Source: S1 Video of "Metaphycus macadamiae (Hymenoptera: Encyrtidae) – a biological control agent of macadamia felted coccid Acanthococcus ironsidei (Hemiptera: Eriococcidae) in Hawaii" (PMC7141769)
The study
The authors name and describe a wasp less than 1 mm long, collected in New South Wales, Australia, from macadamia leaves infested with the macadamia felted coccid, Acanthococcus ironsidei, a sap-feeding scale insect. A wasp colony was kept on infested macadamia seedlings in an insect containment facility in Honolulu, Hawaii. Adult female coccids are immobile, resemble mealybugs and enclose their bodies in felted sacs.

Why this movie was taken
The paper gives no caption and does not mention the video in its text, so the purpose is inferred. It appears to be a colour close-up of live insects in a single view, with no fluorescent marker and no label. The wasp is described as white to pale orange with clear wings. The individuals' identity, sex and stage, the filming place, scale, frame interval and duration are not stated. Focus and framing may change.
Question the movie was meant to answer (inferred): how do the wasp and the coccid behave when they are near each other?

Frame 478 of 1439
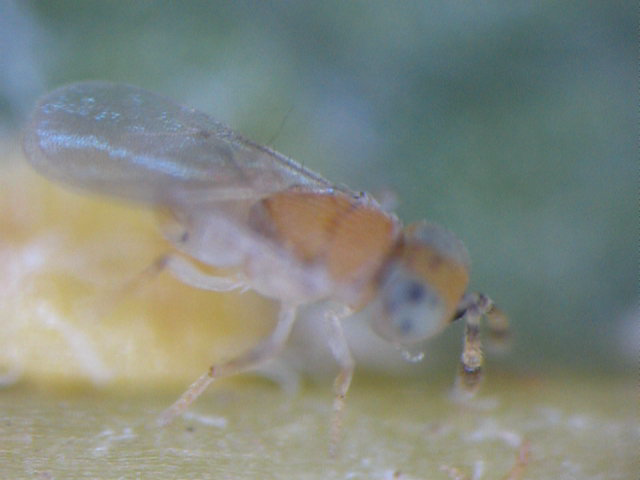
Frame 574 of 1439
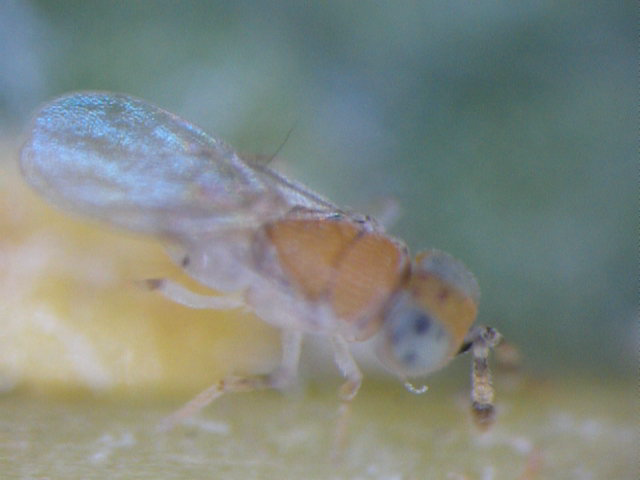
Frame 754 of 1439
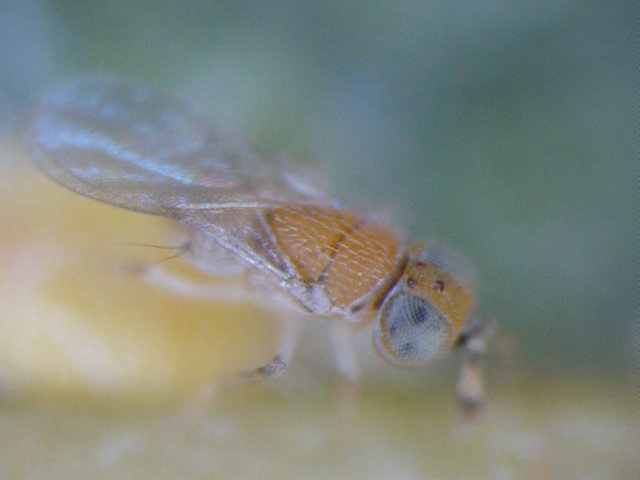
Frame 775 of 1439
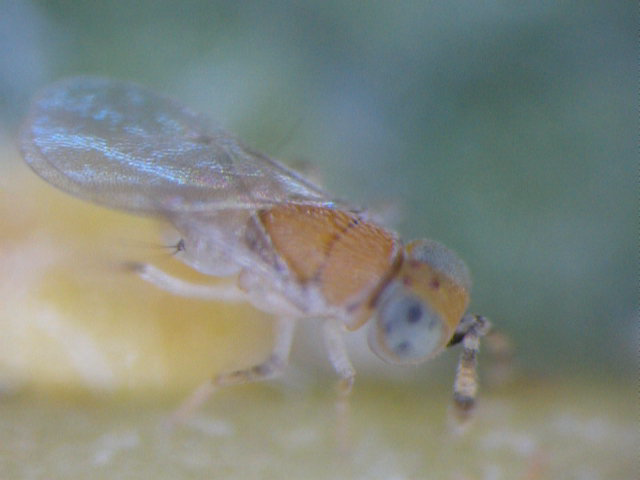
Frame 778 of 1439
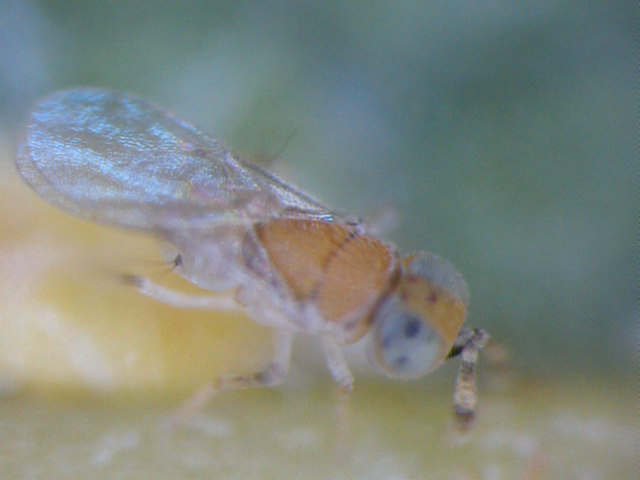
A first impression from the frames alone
A curled thread is carried by the foreleg, stuck at the mouth, then wiped away. Seen: a curled thread rides on the near foreleg (388-394). It is left under the face when the foot reaches the mouth (397-409) and stays there through 574, moving with the head as the body sinks. It disappears as the same leg sweeps past (601-604), and it is still absent at 775 in a focus that would show it. Inference: this is a coccid wax filament, so host wax can foul a wasp under 1 mm long, and the first cleaning stroke moved the dirt to the mouthparts instead of removing it. If wax costs cleaning time, loose filaments could protect the coccid in addition to its sac. The background says nothing about this.

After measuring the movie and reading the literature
Wasp's foot moves leaf thread to its mouth
In one film, a tiny wasp standing beside a scale insect appears to tread on a white thread lying on the leaf, carries a curled thread on that foot, leaves it at its mouth in one wipe of the foot and loses it in the next; what the thread is made of was not tested.

The evidence is one thread on one wasp in one of two movies, and 1 of the 4 foreleg-to-mouth strokes noticed. What the thread is made of, whether it costs the wasp anything and whether wax protects the coccid are untested, and these movies cannot test them.

The wasp stands beside an exposed coccid, perhaps egg-laying (the ovipositor is not visible), until about frame 1363. The first reader saw a curled thread travel from foreleg to mouth and vanish. That is right, and the movie also suggests its source.

A white filament lies on the leaf in front of the wasp. At matched focus its near part keeps 0.88-1.07 of its reference contrast in 15 frames up to 271, then 0.20-0.32 in 21 frames from 286; a neighbouring arc keeps 0.75-0.95. At 274 the near forefoot reaches its end. The foot is bare at 265-268; by 286-289 it carries a knob and a curl. Against a simple pick-up, some leaf signal remains, the lengths on leaf and mouth are not matched, and the knob is not seen at the mouth. The filament could have been kicked aside and another fibre picked up.

The curl moves with the foot to 394. At 397 the foot is at the mouth and the curl is under the face, where none was before. With the antenna in focus, the white signal there has a median of 45.7 during 400-601, against 6.1 before and 8.5 after; without that focus gate the separation is poorer. The thread follows the head (r = 0.997 vertically) and ends during the next stroke, between 601 and 604.

A palp is very unlikely: a similar curl was on the foot first, and no such part shows after other strokes. Coccid wax is likely, because white and sometimes curled filaments lie all around, but other fibres are not excluded.

The wider claim fails to find support. Two of the four strokes happened with no visible thread. The thread stayed at the mouth about 200 frames, with no stroke seen in the frames viewed. Ants also clean the foreleg cleaner with their mouthparts (the nearest paper opened). What is new is only this one followed particle.

The source paper passages, Figs 4 and 8 and the later biology paper gave nothing on it. S2 Video showed no such event in 47 frames viewed, but no stroke either.

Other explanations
LEAF FILAMENT KICKED ASIDE, another fibre picked up (about 12%). For: lengths not matched, residual leaf signal. Against: loss and the appearance of the curl fall in the same 15 frames.

PALP OR OTHER FIXED MOUTHPART (about 3%). For: white, seems joined to the face by a thin stem, fixed to the head; palps have two segments. Against: a similar curl is on the foot first; nothing like it shows in focused frames before 397 or after 604, or after the strokes at 217-229 and 922-937; Fig 4 shows no long projecting part.

FORETIBIAL SPUR as the streak at 388-394 (about 2%). Against: foot bare at 265-268; curl reaches beyond the tarsus at 334-343.

SALIVA OR LIQUID STRAND (about 2%). Against: beaded curl for about 200 frames, on the foot beforehand.

FOCUS OR CAMERA SHIFT hiding the leaf filament (about 2%). Against: focus-matched, registered comparison with a control; equally blurred earlier frames (241-250) still show it.

NOT COCCID WAX but plant hair, exuvial shred, fungal or textile fibre (about 20%): not excluded.

SWALLOWED, CARRIED OFF OR DROPPED at 601-604: cannot tell; the moment falls between decoded frames.

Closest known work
NEAREST OPENED: PMC4632583 (keyword passages). Camponotus ants clean the foreleg antenna cleaner with the mouthparts. Same: dirt goes from foreleg to mouthparts. Differs: ant, test particles from the antenna. Left as new: one thread, probably host wax from the leaf, followed on one encyrtid from foot to mouth.

PMC10607058 (keyword passages): biology of the same wasp, with oviposition and host feeding. Same species and host; the passages returned had no grooming or wax fouling.

PMC12376389 (keyword passages): encyrtid Microterys flavus; the host's waxy cover as defence. Differs: drilling, not leg fouling.

PMC12976177 (abstract only): leaf hairs trap leafminers but spare parasitoids. Differs: plant hairs.

PMC9582030 (abstract only): mealybug wax as defence. Differs: not about parasitoid cleaning.

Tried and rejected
Thread signal below the face is contaminated before 232 and at 274 (halo, foot or leaf), so later frames with the antenna in focus were used. Thread length from 397 to 520 is unreliable, and the 388 value measured the leg and is withdrawn. Leaf registration failed from 475, when the framing moved, so the comparison stops at 445. Stroke rate with and without wax was not estimated: four strokes noticed without viewing every frame, unknown frame interval, no wax-free control. Searches on wax fouling, mealybug and whitefly wax and parasitoid grooming gave no direct match; they cover open-access titles and abstracts only.

